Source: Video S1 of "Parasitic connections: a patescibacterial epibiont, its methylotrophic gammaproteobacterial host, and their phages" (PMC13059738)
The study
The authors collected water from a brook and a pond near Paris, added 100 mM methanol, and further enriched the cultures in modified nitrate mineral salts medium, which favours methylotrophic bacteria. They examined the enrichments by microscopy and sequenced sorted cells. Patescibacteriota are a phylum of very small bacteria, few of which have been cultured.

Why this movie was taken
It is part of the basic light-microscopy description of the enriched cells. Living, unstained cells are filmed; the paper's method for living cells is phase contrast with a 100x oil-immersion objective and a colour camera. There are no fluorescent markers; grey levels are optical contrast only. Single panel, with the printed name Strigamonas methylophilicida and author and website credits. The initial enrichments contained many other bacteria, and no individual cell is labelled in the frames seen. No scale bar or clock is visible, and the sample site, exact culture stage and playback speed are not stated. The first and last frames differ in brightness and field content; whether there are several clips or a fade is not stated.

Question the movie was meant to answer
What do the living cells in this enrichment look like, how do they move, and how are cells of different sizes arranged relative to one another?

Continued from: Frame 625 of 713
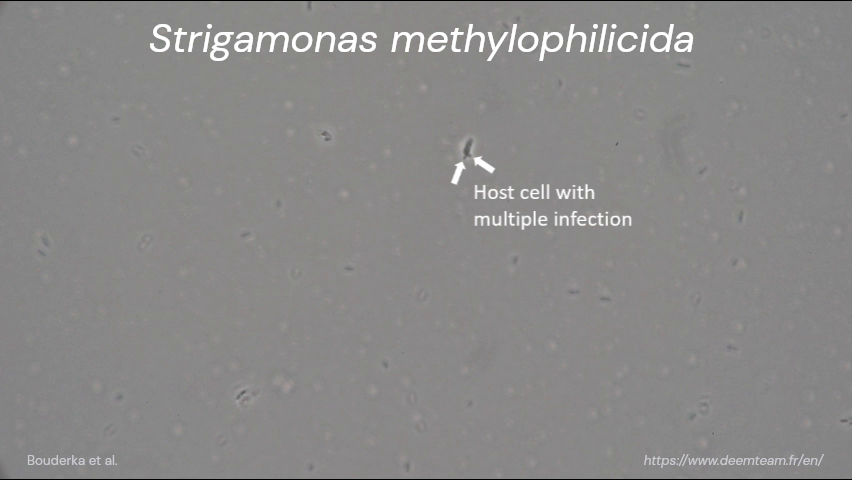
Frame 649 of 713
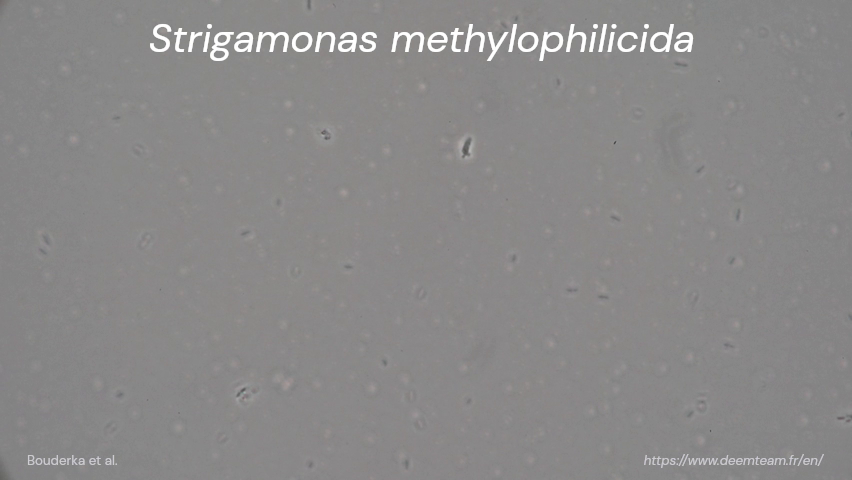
The host and its probable *Strigamonas* cells have not visibly moved. The host keeps the same tilt beside the same rods, and the tiny shift common to cells and optical specks is a change in the picture, so neither swimming nor clear rocking can be claimed.

With the annotation gone, the infected end is easier to read: it forks into a small terminal knob on the narrowed tip and a second bump on one flank, just where the arrows pointed. That supports two separate attached cells rather than one irregular knob. A bump on the opposite flank would be hidden in this pose, so two is a minimum. Their closeness could reflect a favoured attachment site, or a daughter settling next to its parent, and a still arrangement cannot tell which.

The host remains dense and haloed, so even with at least two parasites it shows no obvious loss of contents. The short rod now visible nearby was probably hidden by the label and is not a new arrival. The surrounding rods look crisper, from image quality or focus, not growth.

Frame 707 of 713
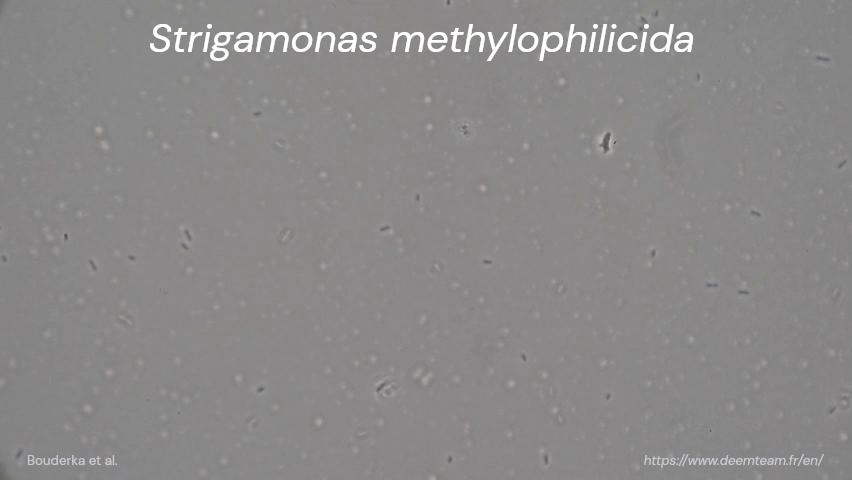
The multiply infected host is moving again, and it turns regularly in place without swimming. Its tilt swings back and forth about once every 15 frames, the same pace as before the hold, and its attached cells go round with it: bumps stand out on both flanks, almost disappear as the outline smooths, then return mainly on one side. That fits *Strigamonas* cells fixed to the host's surface and makes chance neighbours unlikely. With the terminal knob, up to three projections show at once, so there may be three attached cells, or two beside the host's own narrow pole.

The host's large displacement matches that of the rods and lobed clump, so the stage moved and the host made no measurable net progress. Brownian motion would not keep such a rhythm, so a flagellar motor is probably still turning a cell tethered to the glass. Complete loss of motility is therefore unlikely, although parasite load could still weaken propulsion. The tiny speck now beside it is fixed in the optics, not a released parasite.

The host remains dense, without visible lysis, so up to this point the movie shows attachment but not the killing implied by the name.

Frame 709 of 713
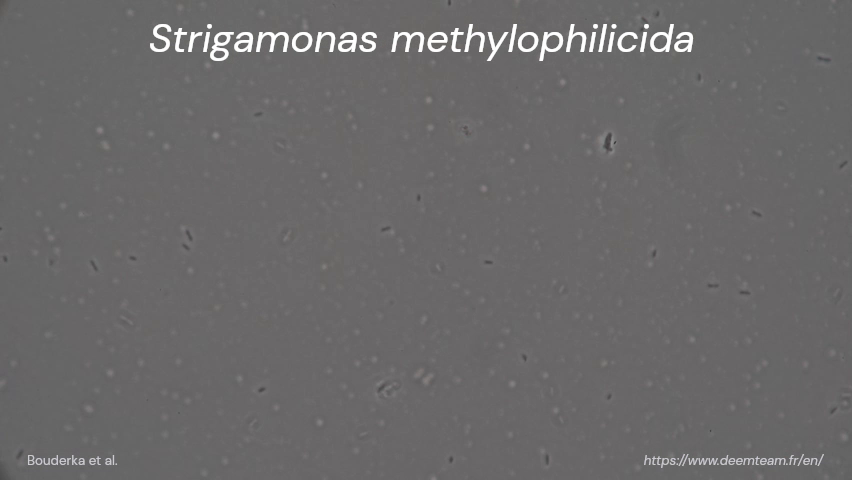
The multiply infected host still makes no measurable progress: it shifts only as far as the rods around it, which again fits a small stage movement. Its clearest bump now stands out on the opposite flank, as expected while it keeps turning in place, so nothing suggests that a *Strigamonas* cell has been lost.

One small free rod, at the side of the field far from the host, has probably swum more than a host length, since it is missing from its old place and a blurred rod lies nearby. If so, this preparation still permits fast swimming, so the host's failure to advance is its own. A tether fits best, because the cell keeps turning, though a parasite burden could add to it.

The whole picture darkens evenly while the title stays bright, so this is a fade-out and not cells losing density or dying. The host remains compact, without visible lysis, so killing remains unshown.

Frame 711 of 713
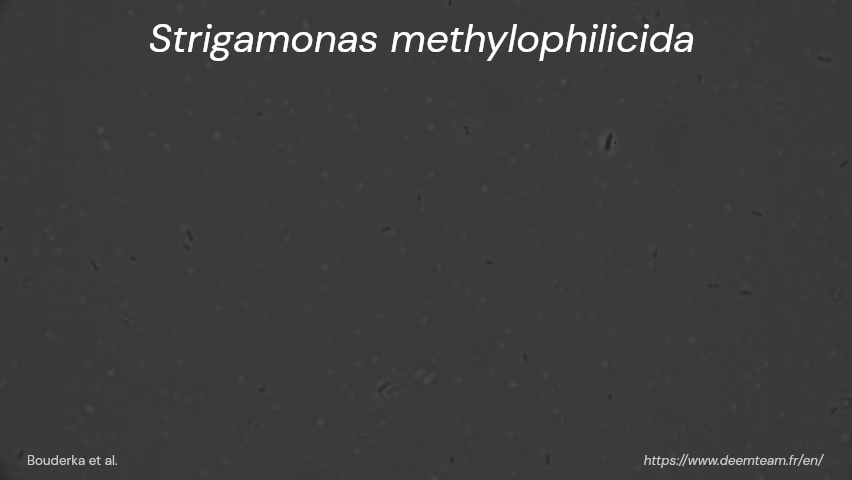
The multiply infected host still makes no progress, holding its place among the surrounding rods, but its outline is now slimmer and smoother and its bumps are hard to see. Because they have vanished and returned before, the host is probably still rolling in place with its *Strigamonas* cells turned out of profile. The fade to dark now hides such small bodies, so loss cannot be excluded.

The free rod on the far side of the field has probably moved again: a blurred rod lies about a host length or more beyond its last position, while its neighbours stay put. This modestly supports my last note that fast swimming is still possible here, so the host's failure to advance is probably its own. A tether fits its regular turning best, with parasite load a possible contributor.

Across the movie, *Strigamonas* rides on hosts that in two fields still swim. Killing of hosts, as the name implies, is never shown.

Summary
Methanol probably feeds the Methylophilaceae hosts, and *Strigamonas*, a tiny patescibacterium, probably takes metabolites from them through surface contact; feeding itself is not visible. Times are frame numbers, because playback speed is unknown.

By frame 85 two large cells, each with a small knob near one end, swam independently and met briefly; by frame 95 they had separated. The authors' labels (frames 109–171) identify them as hosts carrying *Strigamonas*. In frames 249–355 one host swam first with its knobbed end trailing, then leading, while the epibiont repeatedly disappeared and returned at the same end, as expected from a rolling body with a firmly attached cell. In a second field (frames 355–515) a host with an epibiont on its flank swam on a nearly straight path; the stop is a held frame, and the first frames after it (about 461–473) replay the swim just before it. In a third field (frames 515–711) a host labelled as multiply infected turned regularly in place, about once every 15 frames; its apparent travel was stage movement. The final darkening is a fade. No attachment, detachment, lysis or host death was seen, so the killing implied by the name remains unshown.

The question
The movie answers this partly. Arrangement is clearest: small *Strigamonas* cells sit on larger, denser hosts, near an end (frame 171), near mid-body (frames 391 and 469), or as at least two cells at one end (frames 603 and 649). Movement is fairly clear: singly infected hosts swim and turn with their epibionts (frames 1–89, 249–353 and 355–513), whereas the multiply infected host turns without net progress (frames 515–573 and 649–707). Propulsion is probably flagellar, but no flagella are resolved. Appearance is only outlined: no scale bar gives sizes, identity rests on the authors' labels, and free *Strigamonas* cannot be told from other small bacteria. Held frames say nothing about motility.

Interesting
1. The multiply infected host made no net progress, while singly infected hosts swam. Its regular turning suggests a working motor on a cell tethered to the glass, so complete loss of motility is unlikely; parasite load could still weaken propulsion or favour sticking. Confidence is moderate for active turning and low for any link to parasite load, with one such host. Tracking many hosts on non-stick glass, scored by epibiont number and membrane integrity, would test this.

2. Epibionts sat near host ends and near mid-body, and at least two sat together at one end. *Strigamonas* may attach at various sites, with clustering from a favoured site or from division on the host. Confidence is moderate for variable position and low for the cause. Electron microscopy could map sites, and time-lapse of single hosts could separate division from new arrivals.

3. Infected hosts were larger and denser than most surrounding rods. *Strigamonas* may prefer large cells, infection may enlarge them, or the rods may be other species. Confidence is moderate for the difference and low for any cause; two unlabelled large swimmers also showed a bump, while another looked smooth. FISH with size measurements, before and after adding *Strigamonas* to pure host cultures, would distinguish these.

